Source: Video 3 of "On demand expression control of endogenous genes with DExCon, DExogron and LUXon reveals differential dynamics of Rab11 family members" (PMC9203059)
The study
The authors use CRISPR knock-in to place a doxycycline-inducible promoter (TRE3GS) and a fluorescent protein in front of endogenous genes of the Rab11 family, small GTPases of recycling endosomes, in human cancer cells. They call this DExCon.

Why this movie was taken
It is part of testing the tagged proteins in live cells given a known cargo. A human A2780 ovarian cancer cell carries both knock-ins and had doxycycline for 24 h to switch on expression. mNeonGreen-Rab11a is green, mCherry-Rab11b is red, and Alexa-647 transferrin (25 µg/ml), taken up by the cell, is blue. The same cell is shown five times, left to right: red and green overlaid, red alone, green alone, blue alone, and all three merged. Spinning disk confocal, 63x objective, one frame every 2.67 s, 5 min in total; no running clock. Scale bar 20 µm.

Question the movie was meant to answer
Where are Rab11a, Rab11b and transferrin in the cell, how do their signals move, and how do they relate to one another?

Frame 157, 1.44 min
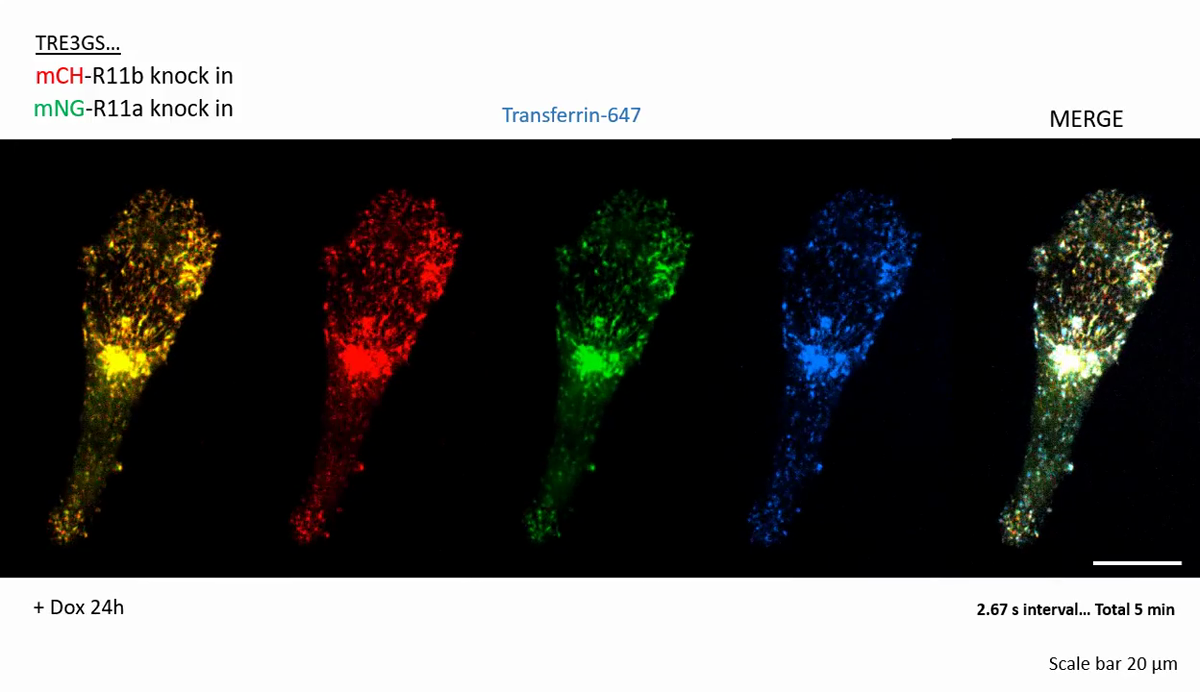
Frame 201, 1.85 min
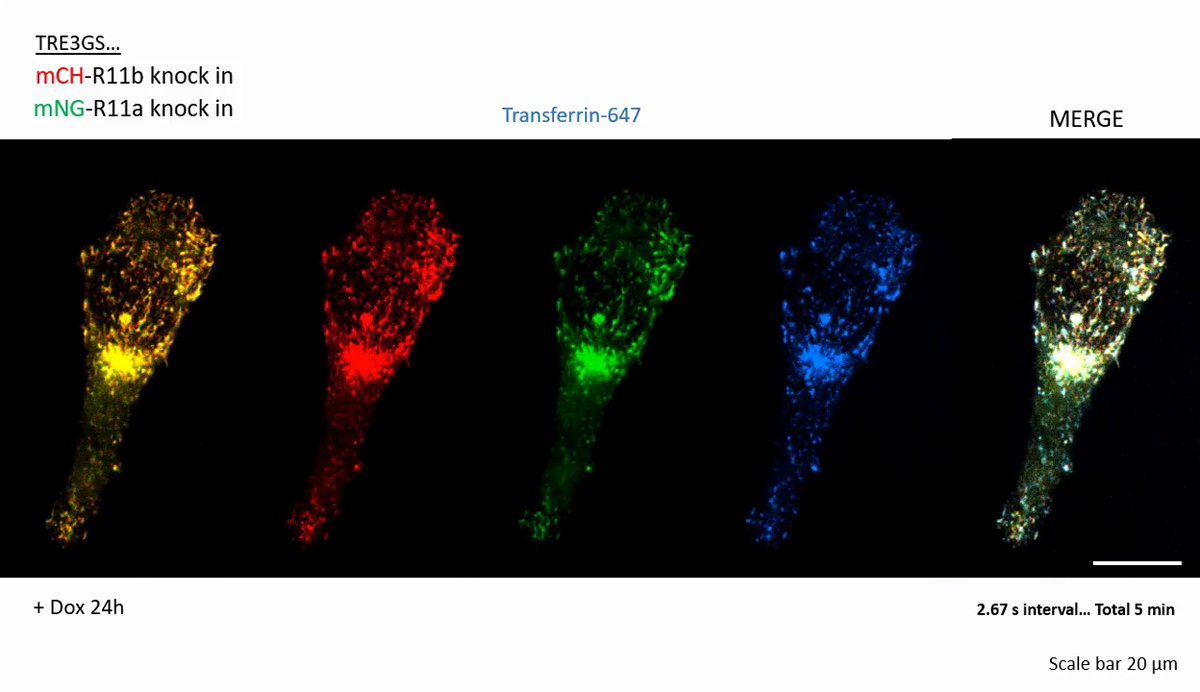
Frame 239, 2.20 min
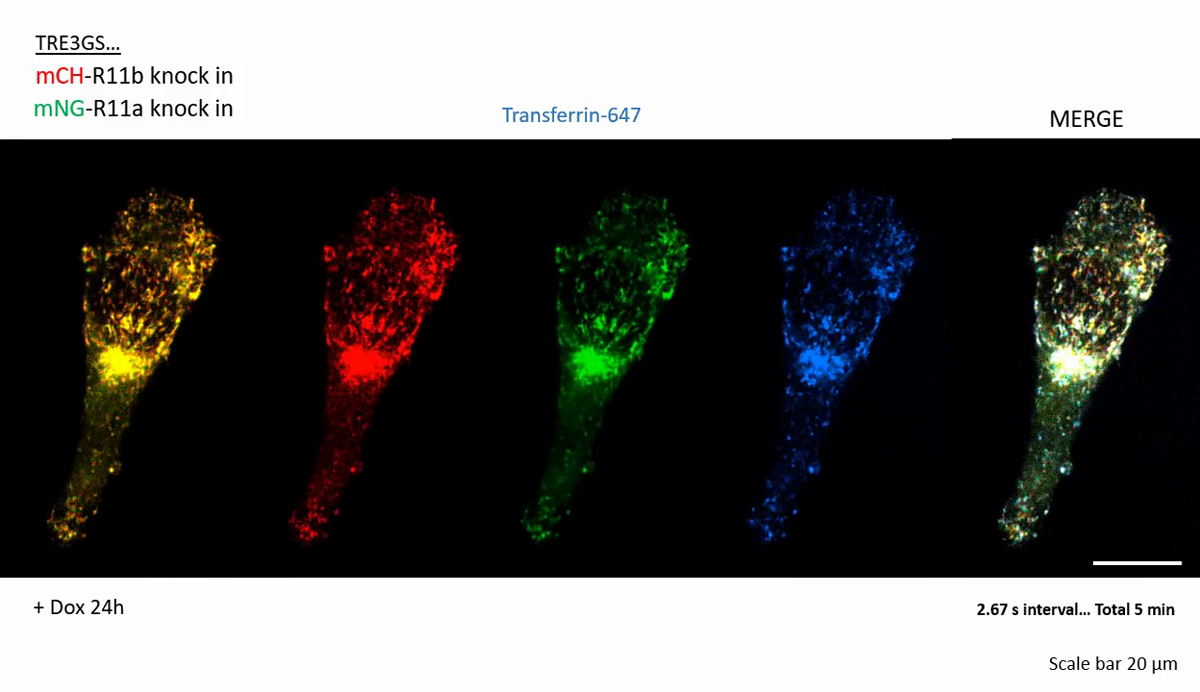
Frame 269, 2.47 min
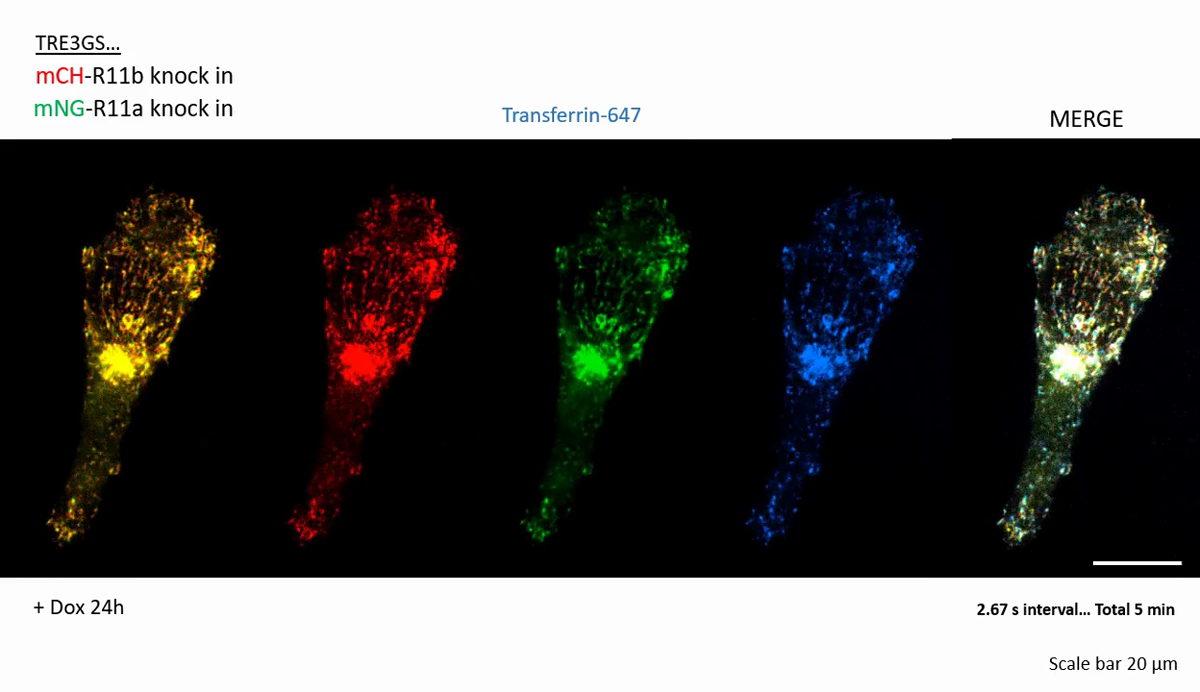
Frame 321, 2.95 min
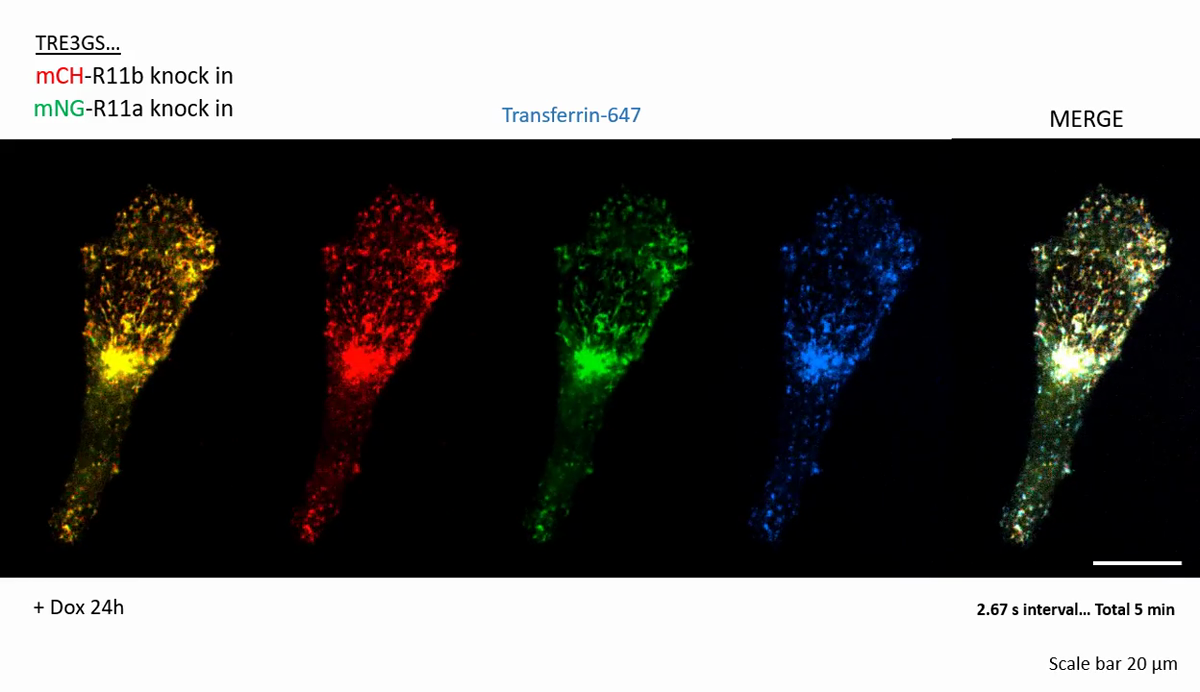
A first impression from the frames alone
One satellite recycling body repeatedly rounds up, opens into a loop, frays into a fan and gathers again without leaving its place. Seen: the body is compact around 1.42-1.85 min, ragged at 2.20, a loop at 2.47 and again at 2.95, a small piece within a fan at 3.47, then a compact patch or tuft from about 4.0 to 5.0. Rab11a, Rab11b and transferrin change together at the resolution of the movie. Established: recycling endosomes are tubular, and opposing motors can stretch and retract them. Inference: a kept membrane hub is being folded and unfolded. It could be a branched tubule cluster, a tubulating vacuole, or carriers wrapping an unlabelled object. The streaks seem to converge near this body as much as on the core, so it may mark a microtubule-organising site or an anchoring point on the nuclear surface.

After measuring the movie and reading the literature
A recycling-membrane clump reshapes without leaving its spot
In the one cell filmed, one clump of recycling membrane beside the main recycling compartment stays in nearly the same spot for five minutes and changes from a compact ball to a ring (seen clearly once) to a ragged cluster, with both Rab11 proteins and transferrin changing together.

What cannot be tested here comes first. The movie shows one plane of one cell, with no nuclear or microtubule label, no photobleaching and no motor inhibition. Membrane continuity, anchoring and cause therefore stay untested.

What is seen is one body, about 9 µm from the centre of the dense recycling core, at the margin of the haze-free zone that is probably the nucleus. It is present from the first frame, not only from 1.4 min. Tracked independently in Rab11a, Rab11b and transferrin, it stays within about 2.0 by 1.1 µm for five minutes, drifting slightly coreward; the tracks agree to about one pixel (scale). Of 24 starting peaks it kept the most contrast with the least movement.

Its signal, normalised to the cell, varies by about 5 % in each channel, with nearly equal totals when compact, ring-shaped and fragmented. That is steadier than any of 64 other tracked spots over the long window, but the ranges overlap over the short one. The other spots are also dimmer, so conservation is suggested, not proved.

The shape changes are real: spread rises and falls together in three channels (correlations 0.64 to 0.79). The body is compact to about 2.05 min, a closed ring near 2.5 min, a hook near 2.9 min, then ragged, then a tuft. 'Repeatedly' is too strong, at one ring and one hook. My ring measurements did not separate them from gaps elsewhere.

The idea that the body organises microtubules came out negative: streaks converge on the core, 103 votes against 37.

Outside this cell the support is thin. Two of the eight most persistent spots viewed in Video 1's cell reshape similarly, one with uncertain tracking; both lie off the tubulin focus. No clear closed ring was seen in the five other movies opened.

The best reading is a lasting recycling-endosome cluster rearranging in place, about 60 %. The main rival is a fold of the core joined outside the plane, about 20 %; global sharpness does not follow ring shape, but only volume imaging could exclude a local shift.

The paper shows this cell in Figure 2-figure supplement 2D and does not mention the body. The nearest paper opened describes dynamic tubulo-vesicular compartments maturing into Rab11 endosomes; motor-driven tubulation is well known. What remains new is the description of one satellite reshaping in place, in one cell.

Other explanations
1. Fold or finger of the core crossing the plane, about 20 %. For: the gap is filled with carriers, 5th-percentile signal 30-42 versus 55 at the body; the body drifts coreward. Against: a dimmer gap persists; whole-cell sharpness stays 0.272-0.316 and does not follow ring index (r 0.02-0.09). A local z-shift is not excluded.
2. Carriers continually exchanging or crossing at one favoured site, about 7 %. For: patch similarity at lag 45 is 0.55 versus null 95th percentile 0.52. Against: continuous position and low intensity variation.
3. Membrane around an unlabelled round object, or a tubulating vacuole, about 10 %. For: dark centre about 1 µm across near 2.5 min. Against: the hole is transient and no round remnant is evident.
4. Separate microtubule-organising site, about 2 %. Against: streak-orientation votes are 103 at the core and 37 at the body; in Video 1 the two similar masses are off the tubulin focus.
5. Noise, saturation or bleed-through, about 1 %. Saturated pixels near the body 0 % green, 4.1 % red, 2 % blue; shape agreement across three channels including far-red transferrin.
A nuclear groove or surface anchor is compatible with several of these: in Video 5 a Rab25 finger sits in a nuclear cleft. Untested in Video 3.

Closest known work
Nearest opened: PMC11567898 (passages): live imaging of endogenous ARF1 tubulo-vesicular compartments maturing into Rab11 recycling endosomes. Same: pleomorphic recycling membranes under endogenous tagging. Differs: HeLa, ARF1 maturation; the passages read do not describe one stationary satellite changing ball-ring-tuft. What is left as new is only that description in one cell.
PMC9845747 (opened, passages): review of motor recruitment through Rab11, KIF13A, KIF3B, FIP3, KIBRA/SNX4 and of tubule extension; supplies a mechanism, not this event.
Not opened, search text only: PMC9081326 (KIF13A sets recycling-tubule length and number); PMC2533098 (myosin-Vb tethers peripheral transferrin compartments); PMC8933627 (Rab11 endosomes at the mother centriole in pre-abscission); PMC11853475 (review: recycling compartment around the centrosome or under the nucleus).

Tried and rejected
First drift and core-centroid estimate included the white caption and was discarded, redone on the cell area. One script failed. Rim-versus-centre, ring-template and hole searches were not specific to visible rings, so the ring rests on inspection in three channels. Ring index against global focus: no relation. Separate microtubule focus: rejected by streak convergence. Video 1 intensity CVs (2-9 %) were not used: the merge has unsubtracted background and tubulin signal. Searches for ring-shaped Rab11 endosomes and recycling-compartment organisation found no direct match.

